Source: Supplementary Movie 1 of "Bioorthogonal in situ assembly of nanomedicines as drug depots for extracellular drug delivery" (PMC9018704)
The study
The authors make two polymer nanoparticles, D-NP and C-NP, whose surface groups are designed to react with each other at mildly acidic pH, as found in tumours. They test how the pair behaves as a drug carrier in mice. A control pair, S-NP/C-NP, is acid-insensitive and is shown in a separate movie.

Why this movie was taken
To watch the D-NP/C-NP pair in a living tumour. Female BALB/c mice with a dorsal skinfold window chamber carry a tumour of GFP-expressing 4T1 mouse breast cancer cells (green). Both nanoparticles are labelled with Cy5 (red) and injected intravenously, 2 mg per mouse. Intravital confocal microscopy under anaesthesia, 20× objective, single merged panel. The printed clock (h:min:s) runs from 0:00:00 to 1:28:00; whether zero is the moment of injection is not stated. No scale bar is visible. White dashed lines were added by the authors; their meaning is not explained in the available text.

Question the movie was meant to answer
Where is the red nanoparticle signal relative to the green tumour tissue, and do its distribution and appearance change over time?

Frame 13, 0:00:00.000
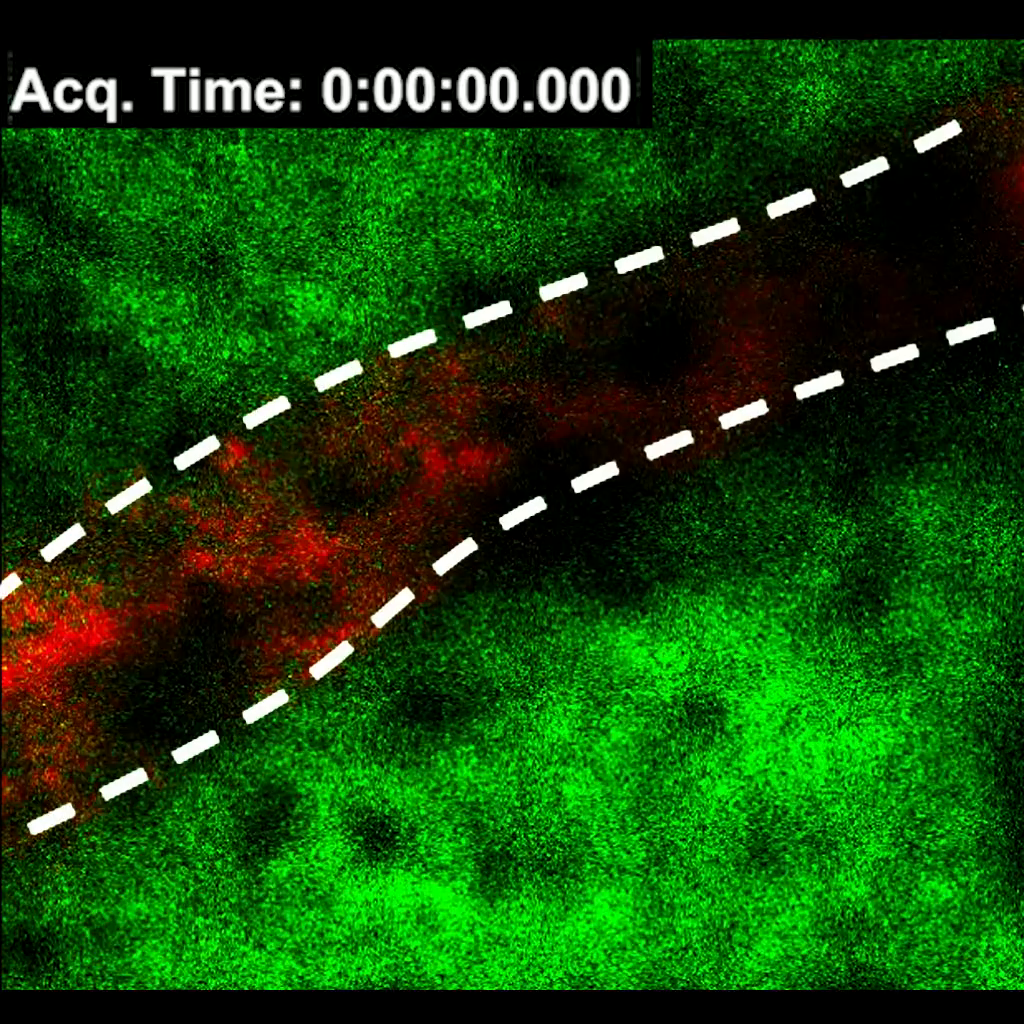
A 4T1 breast tumour growing in a skinfold window is fed by blood vessels that run between masses of cancer cells, and anything injected intravenously must cross the vessel wall to reach those cells. Tumour vessels are typically irregular and leaky, with sluggish flow and poor lymphatic drainage, so particles can escape but often stay near the wall. Glycolytic, poorly perfused tumour cells also acidify the surrounding interstitium, and this is the cue meant to make D-NP and C-NP react with each other, probably linking them into larger assemblies that would be harder to wash back out.

At clock zero, GFP-expressing tumour cells flank a GFP-poor corridor that is most likely a vessel, with the authors' dashed lines probably tracing its walls. Cy5 nanoparticles are already present and almost entirely confined to this corridor, so the tumour cells on either side have received little detectable carrier. Within it the Cy5 is patchy, strong toward one end and faint toward the other, with dark gaps. Flowing plasma would normally look more even, so blood cells, uneven perfusion, a tilted vessel or early clustering could all contribute. Cy5 marks both particles alike, so it cannot by itself show that they have reacted.

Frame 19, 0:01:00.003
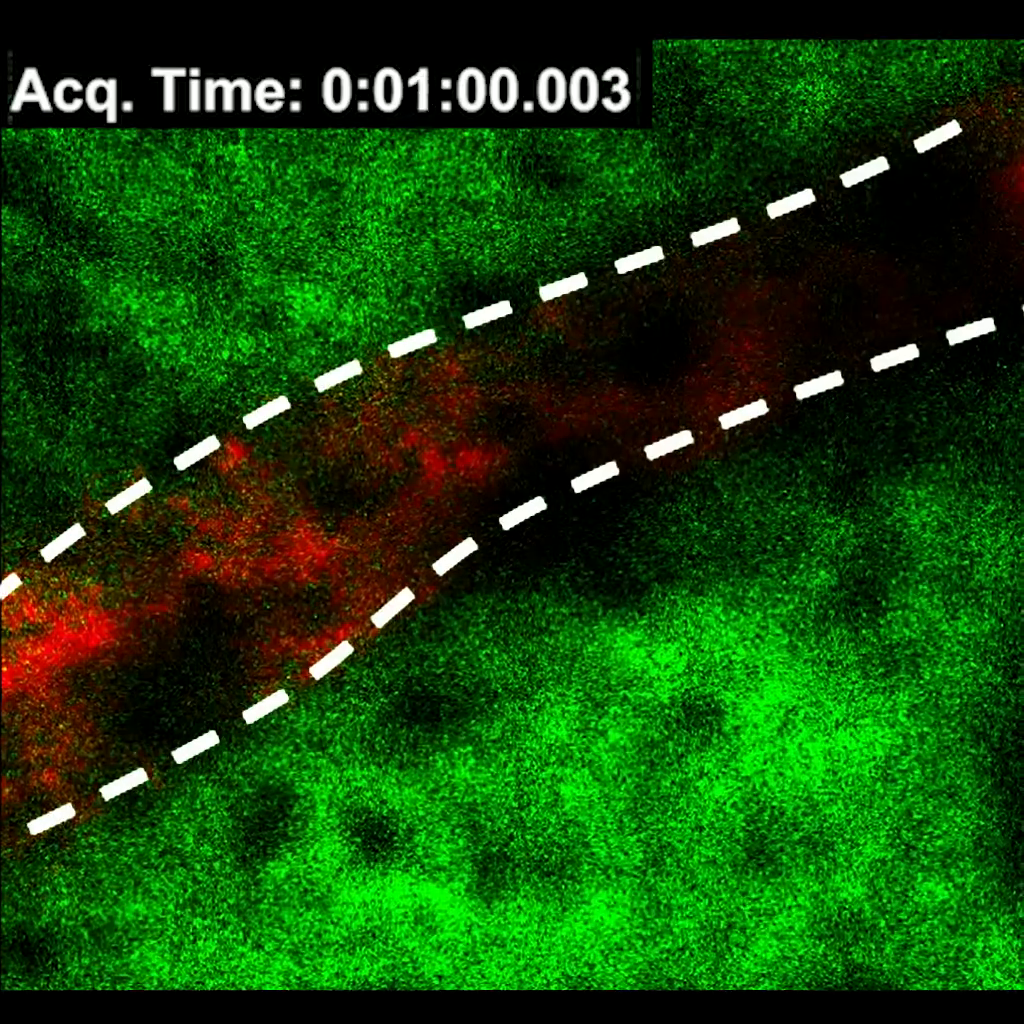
The tumour and nanoparticles give no new information as the clock reaches one minute, because the picture is still the scan shown at 0:00. The grain of the GFP tissue is the same apart from small compression changes, whereas photon noise, breathing and blood flow should alter it between scans of a live mouse. Cy5 therefore keeps the same patches and dark gaps between the dashed lines without telling us whether anything moved.

The biology is as described at the start: carrier associated with the presumed vessel and no clear Cy5 among the GFP-expressing cells on either side. In a perfused vessel, blood clears a field this size within seconds, so a genuinely new scan with the same patches would favour particles held by the vessel lining, lodged in stagnant blood or lying just outside the wall. That test has yet to be made, and neither retention nor a reaction between D-NP and C-NP can be judged from this interval.

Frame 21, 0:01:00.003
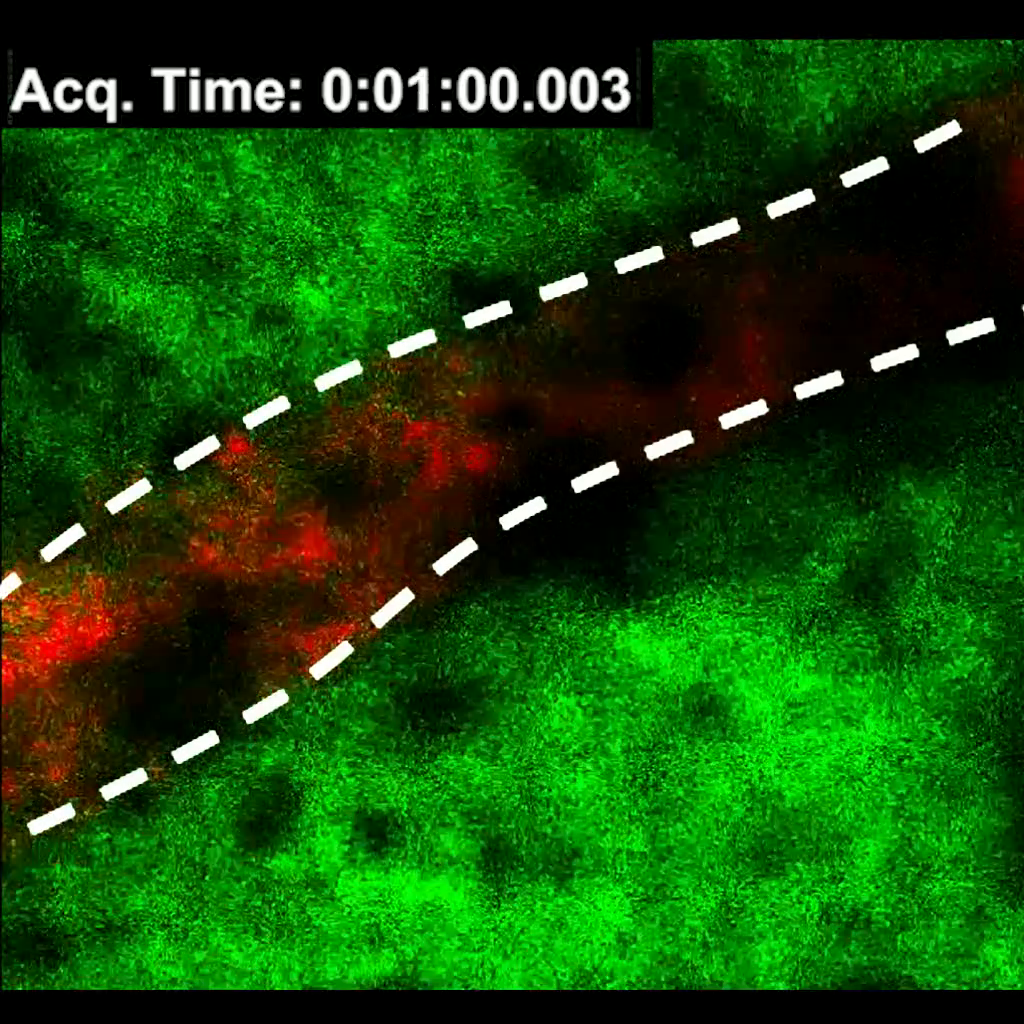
The nanoparticles keep their places along the presumed vessel, and here that means something: although the clock still reads one minute, the grain of the GFP tissue has changed throughout, so this is a fresh scan. The Cy5 patches, strongest toward one end, and the dark gaps between them return at the same positions. Free-flowing blood would have rearranged them, so the particles in the bright patches are probably stuck to or taken up by the vessel lining, lodged in stagnant blood, or lying just outside the wall. Moving red cells no longer explain the gaps well, though steady uneven perfusion or a tilted vessel still could.

Some Cy5 patches look more compact, but the GFP texture sharpens with them, so a small difference in focus or image quality explains this better than D-NP/C-NP clustering. The GFP-expressing cells on either side still show no clear gain of carrier. Retention alone does not show that the two particles have reacted.

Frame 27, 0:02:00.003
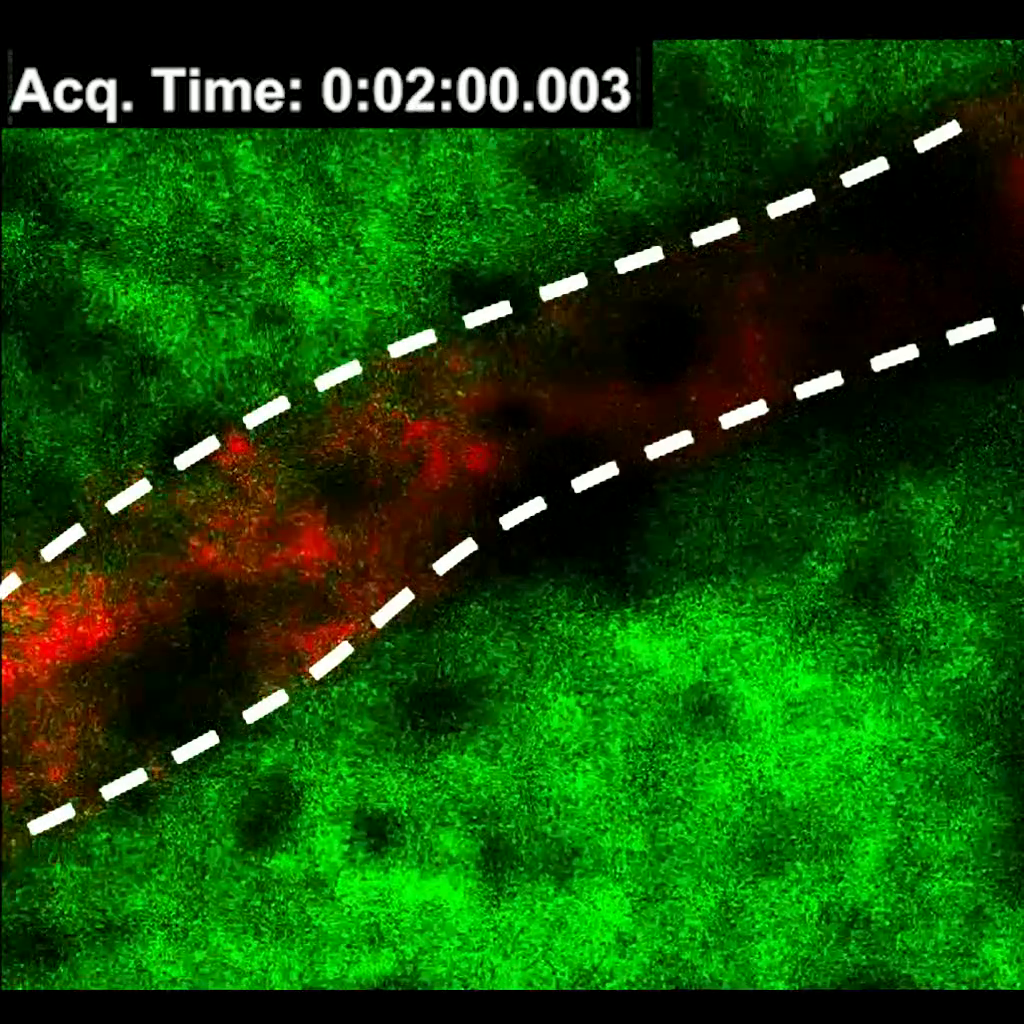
The nanoparticles and tumour show no visible change as the clock reaches two minutes. Cy5 keeps the same patches and dark gaps within the presumed vessel, still strong toward one end and faint toward the other. The GFP-expressing cells on both sides show no detectable gain of carrier, and no Cy5 front spreads outward from the dashed lines.

This stillness carries no weight as evidence of retention. Even the fine grain in the GFP tissue is unchanged, which separate scans of living tissue would not give, so this is the previous scan under a new clock label. It neither adds to the case for held particles nor says anything about D-NP and C-NP assembling, which might make Cy5 patches grow, brighten or merge. Later scans are needed to separate true retention from slow exchange.

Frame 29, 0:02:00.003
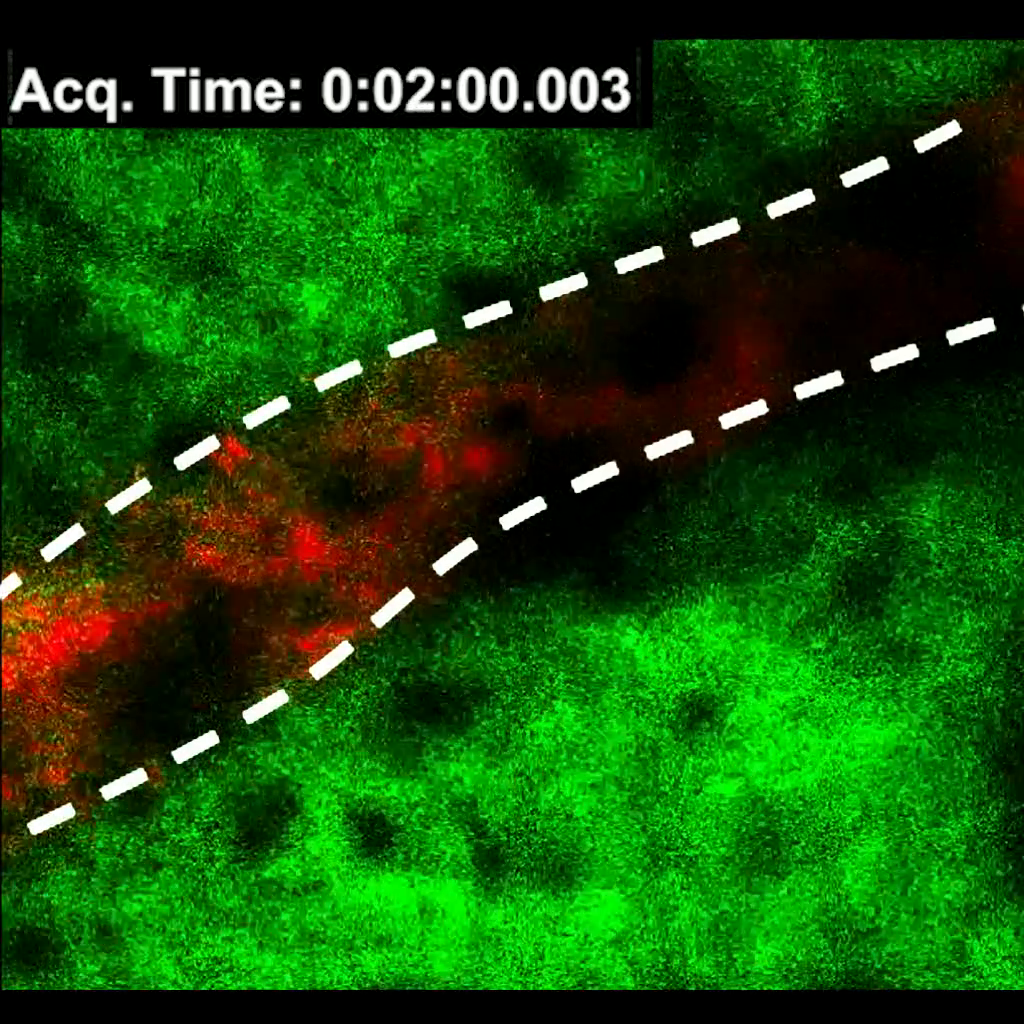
The nanoparticles stay associated with the presumed vessel, and this image is a fresh scan even though its printed clock still reads two minutes. The fine grain of the GFP-expressing tissue changes along with the Cy5 patches, and the tissue itself hardly moves. The picture therefore updates out of step with the clock, which also explains the identical view when it reached 0:02:00.

The Cy5 patches and dark gaps have now kept their places across separate scans, which strengthens the case for held particles over freely flowing ones. Some patches are sharper, but because GFP changes too, D-NP and C-NP assembly is not shown. Cy5 overlaps GFP at the corridor's brighter end, yet overlap within one optical section's thickness does not establish uptake, and no Cy5 spreads into the tumour masses.

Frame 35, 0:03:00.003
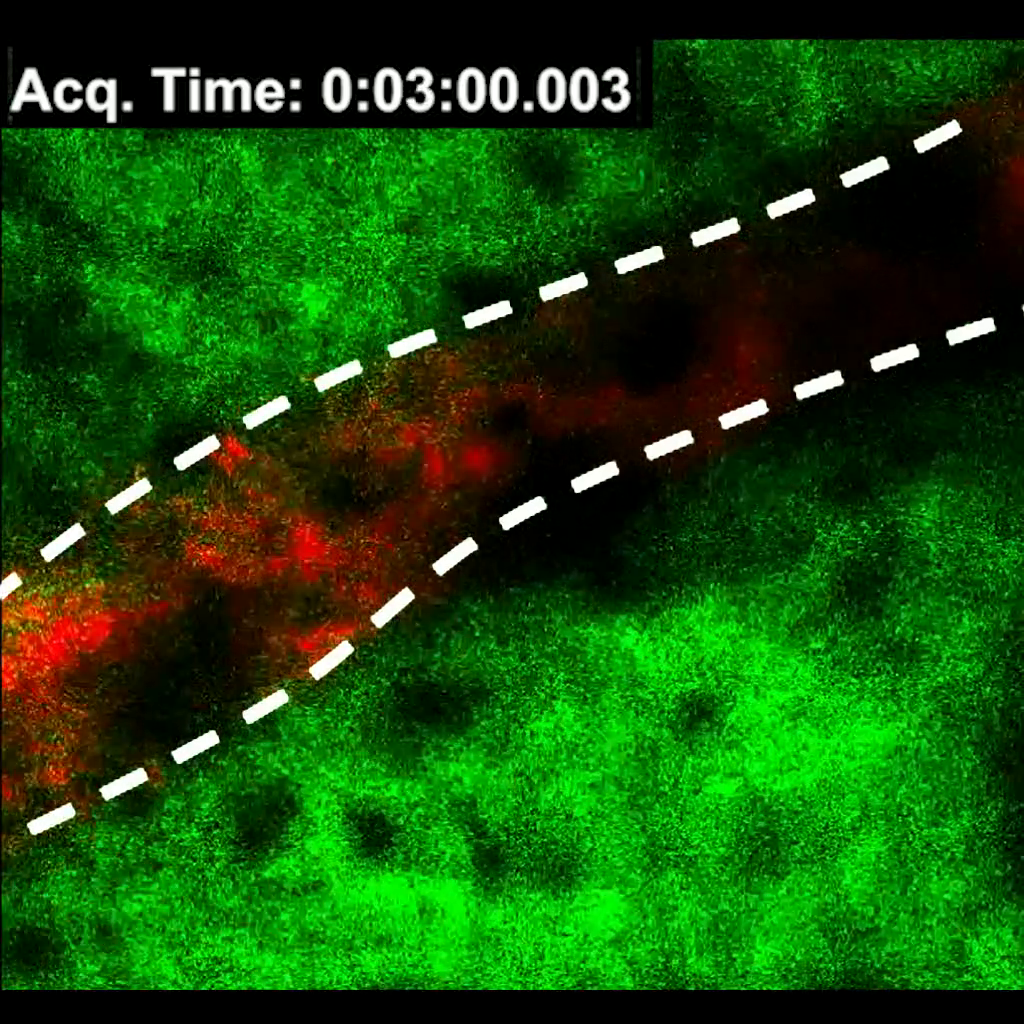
The nanoparticles and tumour show no biological change as the clock reaches three minutes. Cy5 keeps the same patches and dark gaps inside the presumed vessel, and the GFP-expressing cells on either side gain no detectable carrier. Even the fine grain within the GFP tissue is preserved, although photon noise and breathing should alter it between scans of a live mouse, so this is the previous scan under a new clock label.

The interval therefore cannot tell held particles from slowly exchanging ones, and it neither supports nor argues against D-NP and C-NP assembling. The case for retention rests on patches that persist when the tissue grain does change.

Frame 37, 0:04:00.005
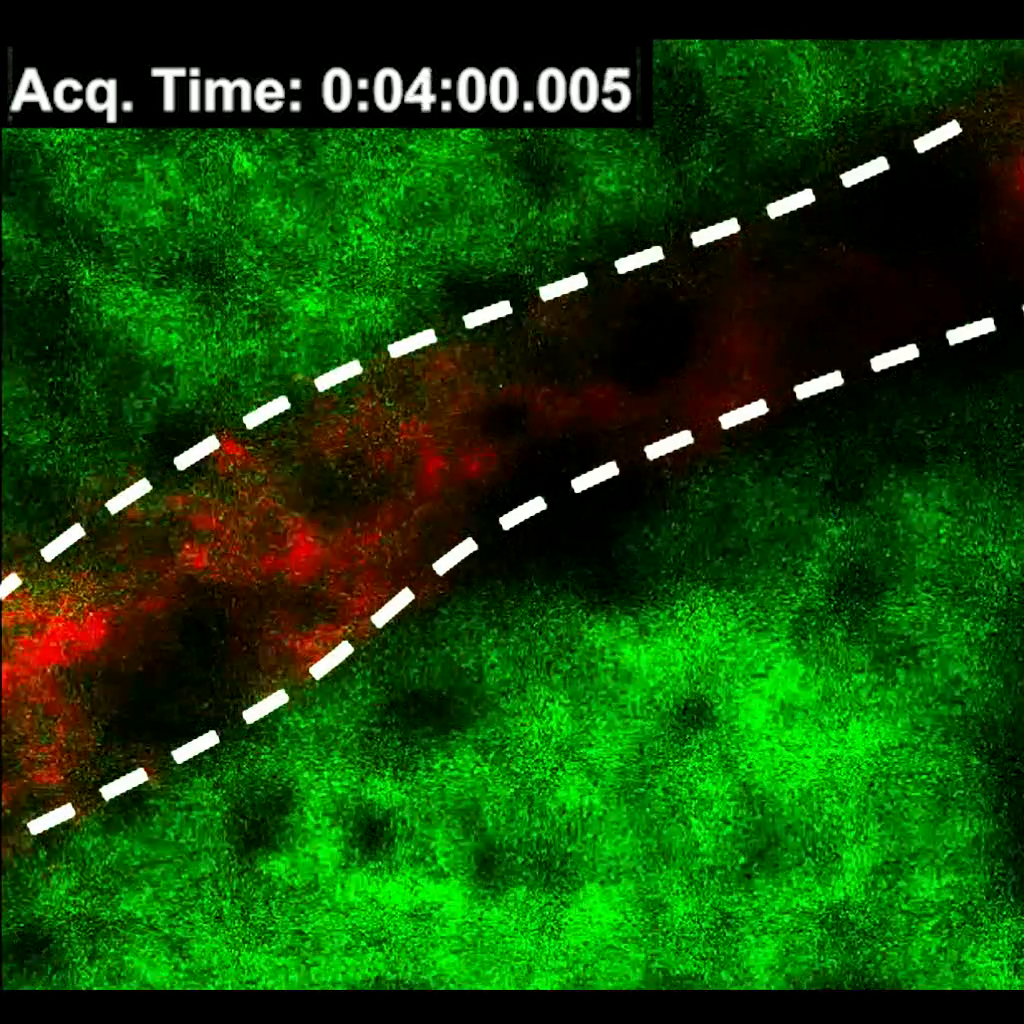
The nanoparticles in the brightest part of the presumed vessel still appear to be held in place, and this interval is better evidence for that than the last one. The grain of the GFP tissue has changed, so this is a fresh scan. Even so, the compact Cy5 spot against the upper wall, the central cluster and the pair of patches farther along keep their spacing, moving together by only a slight amount. Flowing blood would have rearranged them, so the particles are probably bound to or inside lining or perivascular cells, trapped in stagnant blood, or just outside the wall.

Several Cy5 patches look a little dimmer, but the GFP haze among them and a bright GFP spot in the neighbouring tumour fade as well. A small focus shift explains this better than washout. No patches clearly merge or grow, and no Cy5 spreads among the tumour cells, so neither D-NP/C-NP assembly nor deeper delivery is visible yet.

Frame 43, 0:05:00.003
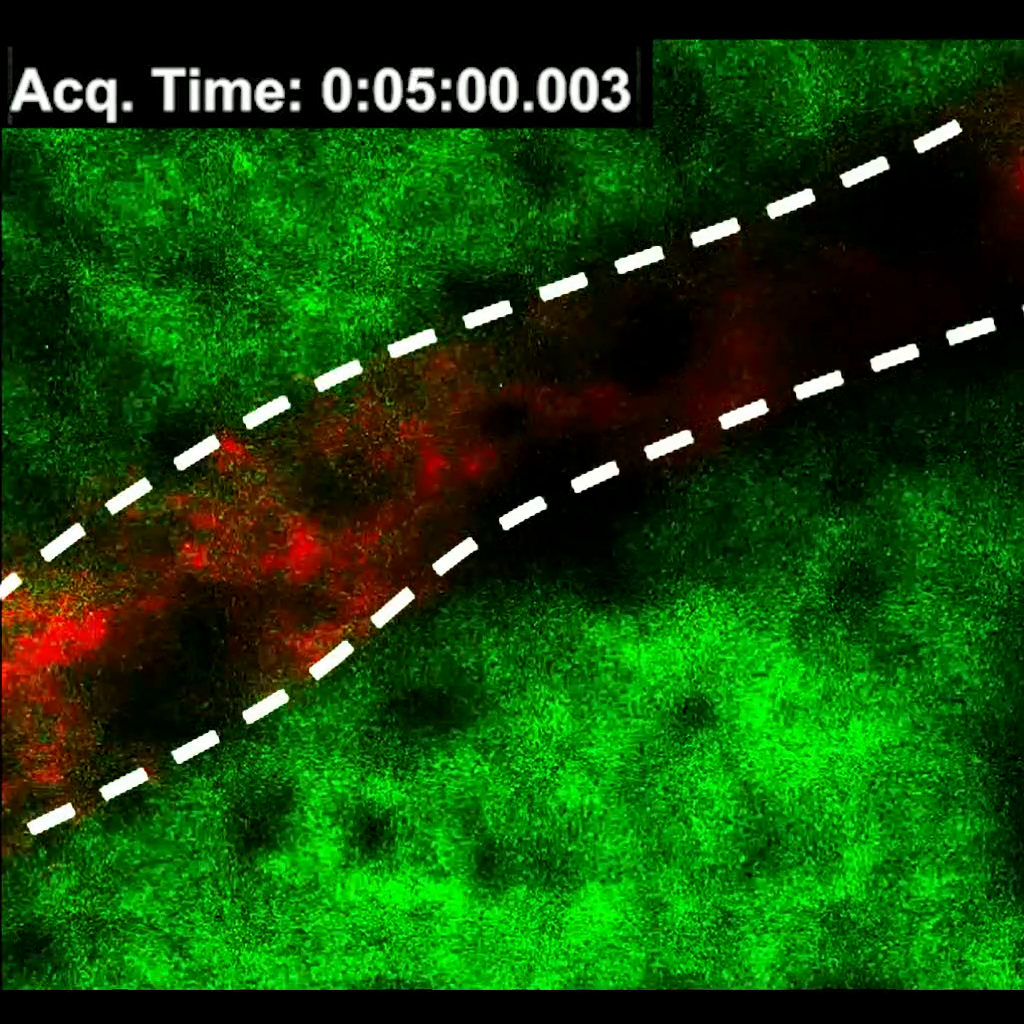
The nanoparticles and tumour show no resolvable biological change by five minutes. Cy5 keeps the same compact spot at the upper wall, the same central cluster and the same paired patches, with the dark gaps between them intact. The GFP-expressing cells on both sides gain no detectable carrier. Because the fine grain in the GFP tissue also carries over, this is again the same scan under a new clock label, so it adds nothing to the case for retention and shows no sign of D-NP and C-NP assembling.

The lack of spread into the tumour is not surprising this early. In another breast tumour viewed through a skinfold chamber, single tracked particles drifted only a few nanometres per second, and 100-nm particles were estimated to need over six hours to reach tumour cells after leaving a vessel (PMC2750102). Slow leakage close to the wall could therefore go unseen here.

